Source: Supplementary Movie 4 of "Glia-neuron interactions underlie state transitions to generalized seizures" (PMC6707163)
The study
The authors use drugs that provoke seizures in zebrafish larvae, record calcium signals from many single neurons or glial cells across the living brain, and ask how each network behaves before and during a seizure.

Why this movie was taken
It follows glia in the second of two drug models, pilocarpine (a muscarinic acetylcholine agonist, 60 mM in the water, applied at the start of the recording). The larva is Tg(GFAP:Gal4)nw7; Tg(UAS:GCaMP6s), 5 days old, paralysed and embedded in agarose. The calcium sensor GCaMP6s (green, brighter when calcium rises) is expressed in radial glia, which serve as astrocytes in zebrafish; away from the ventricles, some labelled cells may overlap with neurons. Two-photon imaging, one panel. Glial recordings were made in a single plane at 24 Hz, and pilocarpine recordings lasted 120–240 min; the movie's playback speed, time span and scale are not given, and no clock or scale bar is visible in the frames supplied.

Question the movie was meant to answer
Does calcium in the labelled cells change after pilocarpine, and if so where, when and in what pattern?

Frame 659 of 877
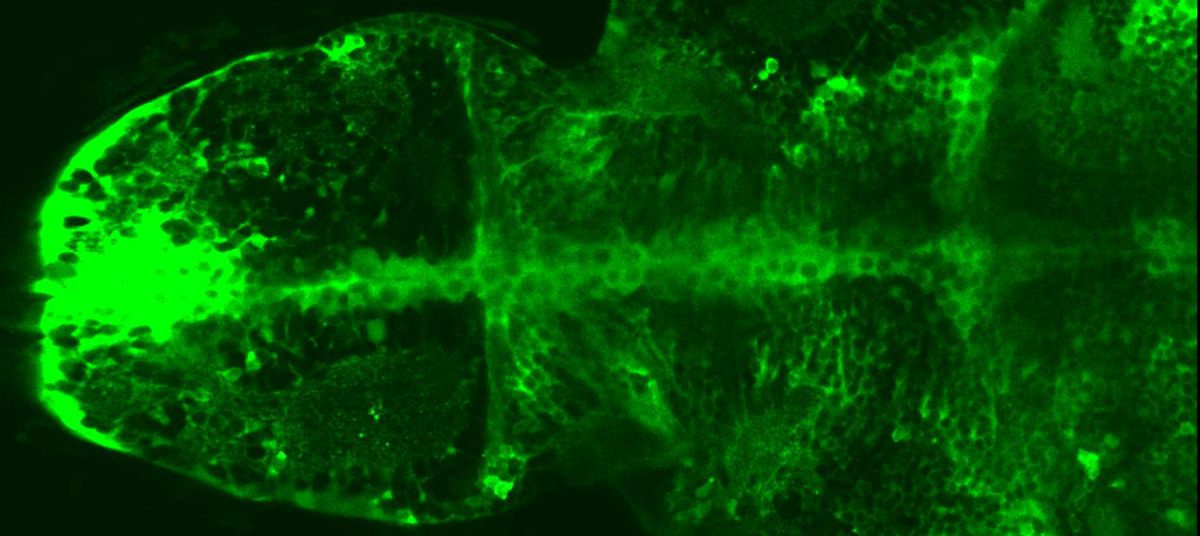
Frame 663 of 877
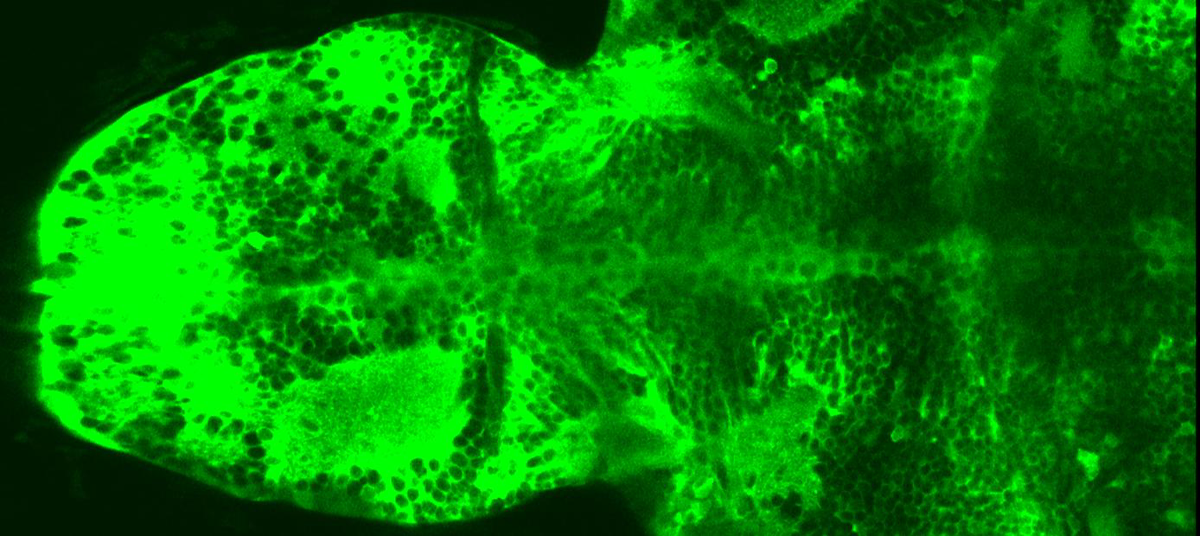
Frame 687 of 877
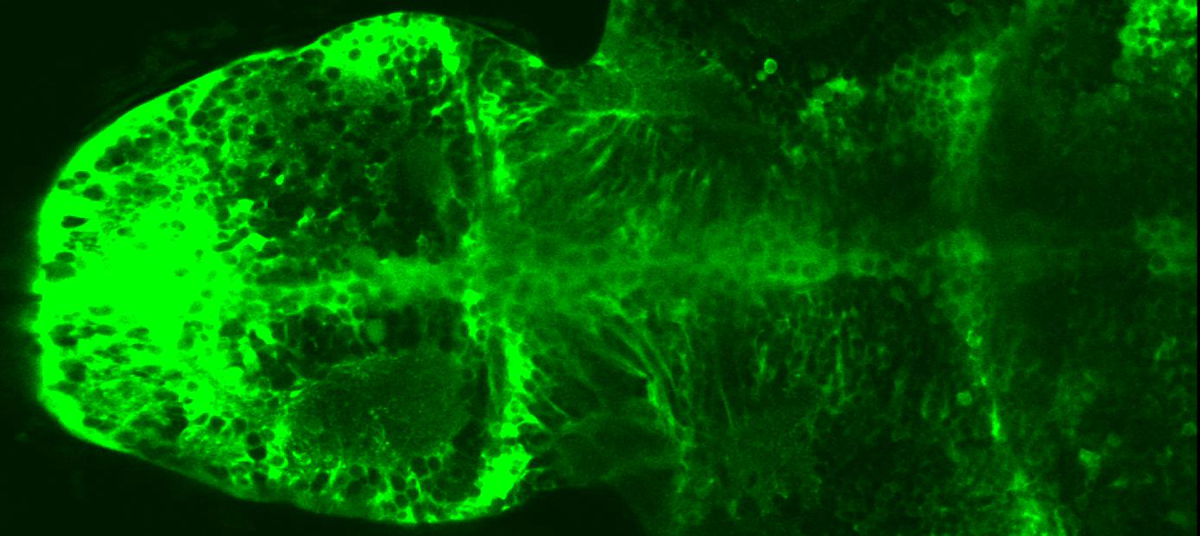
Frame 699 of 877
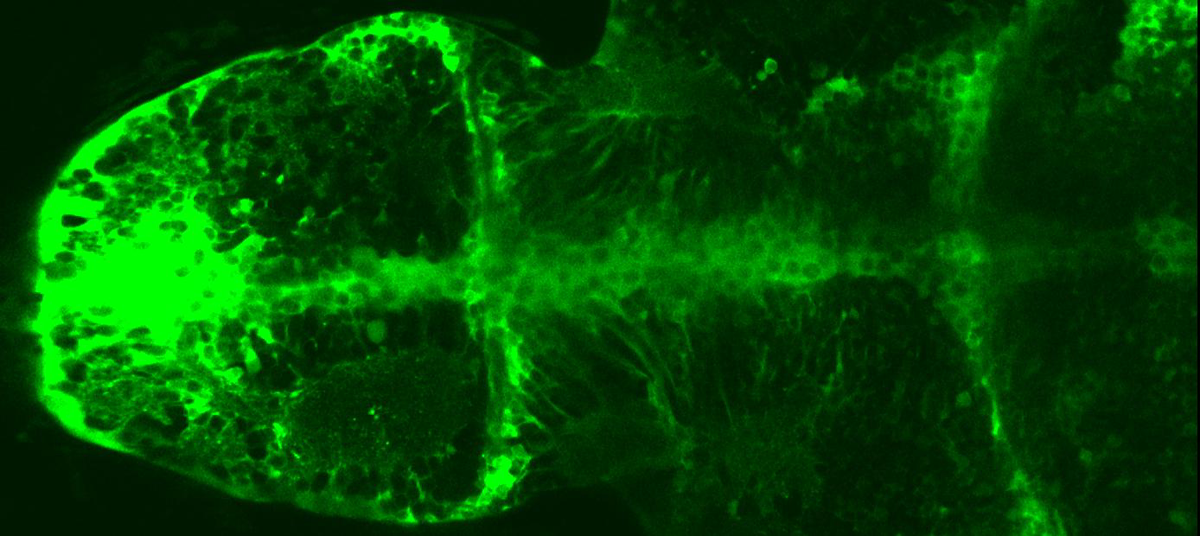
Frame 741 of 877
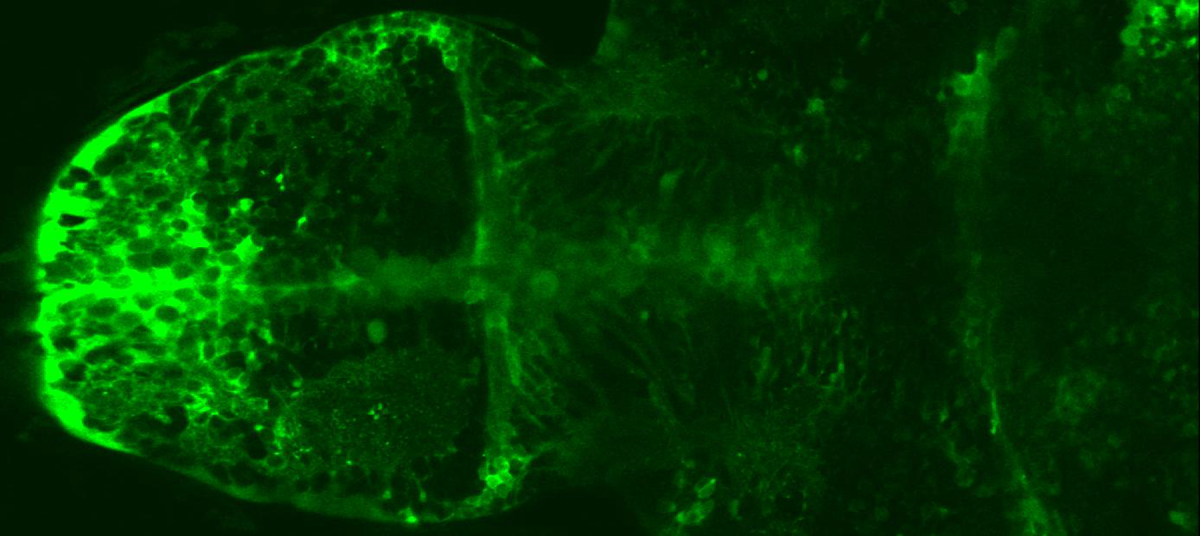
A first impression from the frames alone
Midline recruitment and the telencephalic surge are separable, and their order reverses between the third and fourth events. Seen: events 1 and 2 (493, 619-626) load the bulbs and at least part of the ventricular midline with little telencephalic neuropil. In the third event the midline is already full at 659, before the telencephalon joins at 663. In the fourth the telencephalon and bulbs are near saturation at 835-837 while the midline is still dark, and it fills only by 851. Neither component is therefore a prerequisite for the other's onset. Inference: the labelled network may have two modes, a ventricular-glial response to modest or neuromodulatory drive and a forebrain surge tied to intense synaptic activity. Pooling them as one kind of glial event would mix different processes.

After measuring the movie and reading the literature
Apparent order reversal is two merged events
In one pilocarpine-treated fish, the brain midline lit up after the side tissue at all four onsets that began with a dark midline, and the apparent reversal of order arose because a small event ran straight into a seizure.

The cause cannot be tested here: there is no neuronal channel, drug block, 24 Hz trace or second pilocarpine larva. What follows is timing in one larva, checked against one PTZ larva.

The first reader saw the midline fill before the telencephalon in the third event and after it in the fourth, and proposed two modes. The frames are as described: at 659 the midline is at +95% with the telencephalon at baseline; at 837 the telencephalon is at +226 to +273% and the midline at +29%. Clipping, drift and repeated frames do not explain this.

The reversal is better read as two events run together. At 655 the lateral diencephalon jumps over 200%, then falls by about half by 659 as the midline lights up. This resembles event 1. At 661-663 lateral tissue rises again and the telencephalon surges. In event 4 there is no such close precursor, and the midline follows the surge.

The order that stays fixed is lateral before midline: 4 of 4 onsets from a low midline, by 2.1 to 5.2 frames. In the PTZ glial movie, 6 of 6 scored preictal events start in hindbrain or tectum and reach the midline 2-4 frames later; in its 2 seizures the telencephalon leads by 0-1 frame, too little to settle an order.

Several measurements go against a tidy version. The telencephalon is not silent in the midline-dominated events: it rises 7-20% in event 1 and 8-15% at 655, before the midline, but not in event 2. The bulb rises with the lateral tissue in event 1. In event 4 the telencephalon-versus-lateral order is undecided. In the neuronal pilocarpine movie the telencephalon leads one of two seizures, unlike the paper's PTZ neurons.

The paper already reports neurons before glia, preictally and at the first seizure, and a late telencephalon. Its pilocarpine heat map seems to show this larva; by an eye-read alignment of five bands it marks the seizure near frame 655 and ends near 769, before event 4, using cells along the ventricles. Left as new are the double step, the lateral-to-midline lag, and event 4, where midline ROIs stay within 10% of baseline until 833 while forebrain and lateral signal climb. That is 1 of 2 surges in one larva, after an earlier seizure. Whether the early signal is neuronal or in distal glial processes is untested. I rate it a modest new case of a known pattern.

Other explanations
1) First reader: one event class with reversible order and two independent drives. For: amplitudes dissociate (no large telencephalic surge in 3 of 4 midline onsets), and in E4 the telencephalon rises before the midline. Against: the lateral trace falls and re-rises within 'event 3'; lateral-midline order reverses in 0 of 4; weak telencephalic signal already leads the midline in E1 and E3a, which partly meets the reader's own refuting test (not in E2, so not in every event). True reversal about 0.1; separate drives untested.
2) Centripetal spread within radial glia, lateral processes first and ventricular somata later. Fits the fixed order and the visible radial fibres; not exclusive with the best explanation; about 0.4 as a contribution. The early bulb rise in E1 is not explained by it. Not separable here.
3) Saturation, drift, repeated frames. Against: checks and recurrence of the pattern in another larva. Axial focus shift was not measured separately. About 0.03.
4) Noradrenergic midline mode and glutamatergic forebrain mode. No test in these data. The paper's glutamate rise near glia only at generalized seizures is compatible. Cannot tell.

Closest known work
Nearest: PMC6707163 (source; passages read). Same data; reports neuron-then-glia order and late telencephalon, mainly under PTZ. Left as new: the 655/661 double step, the lateral-to-midline lag within the GFAP:Gal4 label, and the unplotted second pilocarpine surge.
PMC9297858 (opened, passages): eaat2a mutants; ventricular glia burst with seizures, anterior forebrain recruited with delay; no midline-versus-lateral lag in the passages read.
PMC6424556 (opened, passages): PTZ neuronal seizures spread anterior to posterior, the opposite regional order; neurons only.
PMC9139036 (opened, passages): telencephalon least sensitive to PTZ; neurons only.
PMC11089000 (opened, passages): mouse hippocampal astrocyte signals travel from distal processes to soma over seconds; similar delay, no seizures.
PMC12265949 (abstract opening only): noradrenaline and astroglia in larval zebrafish.

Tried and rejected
Saturation, drift and repeated frames as causes: rejected. Strict reversal inside one event: rejected by the two-step lateral trace (13). Bulb for order: not used, clipped. E3b midline half-times: not usable (23, 28). 5 SD onsets in E4: scattered from 817 to 837, because of the slow ramp; tel_upper crosses at 817 before the lateral diencephalon (825-829), yet half-rise puts lateral first (832.7-833.7 against 834.5-834.7), so E4 telencephalon-versus-lateral order is undecided (23). Noise null for weak telencephalic jumps and a shuffle test of the heat-map alignment: not run. Searches (24-27, 33-35, 37) returned no paper on midline-versus-lateral glial lag in zebrafish seizures beyond the source; this is not proof of absence.

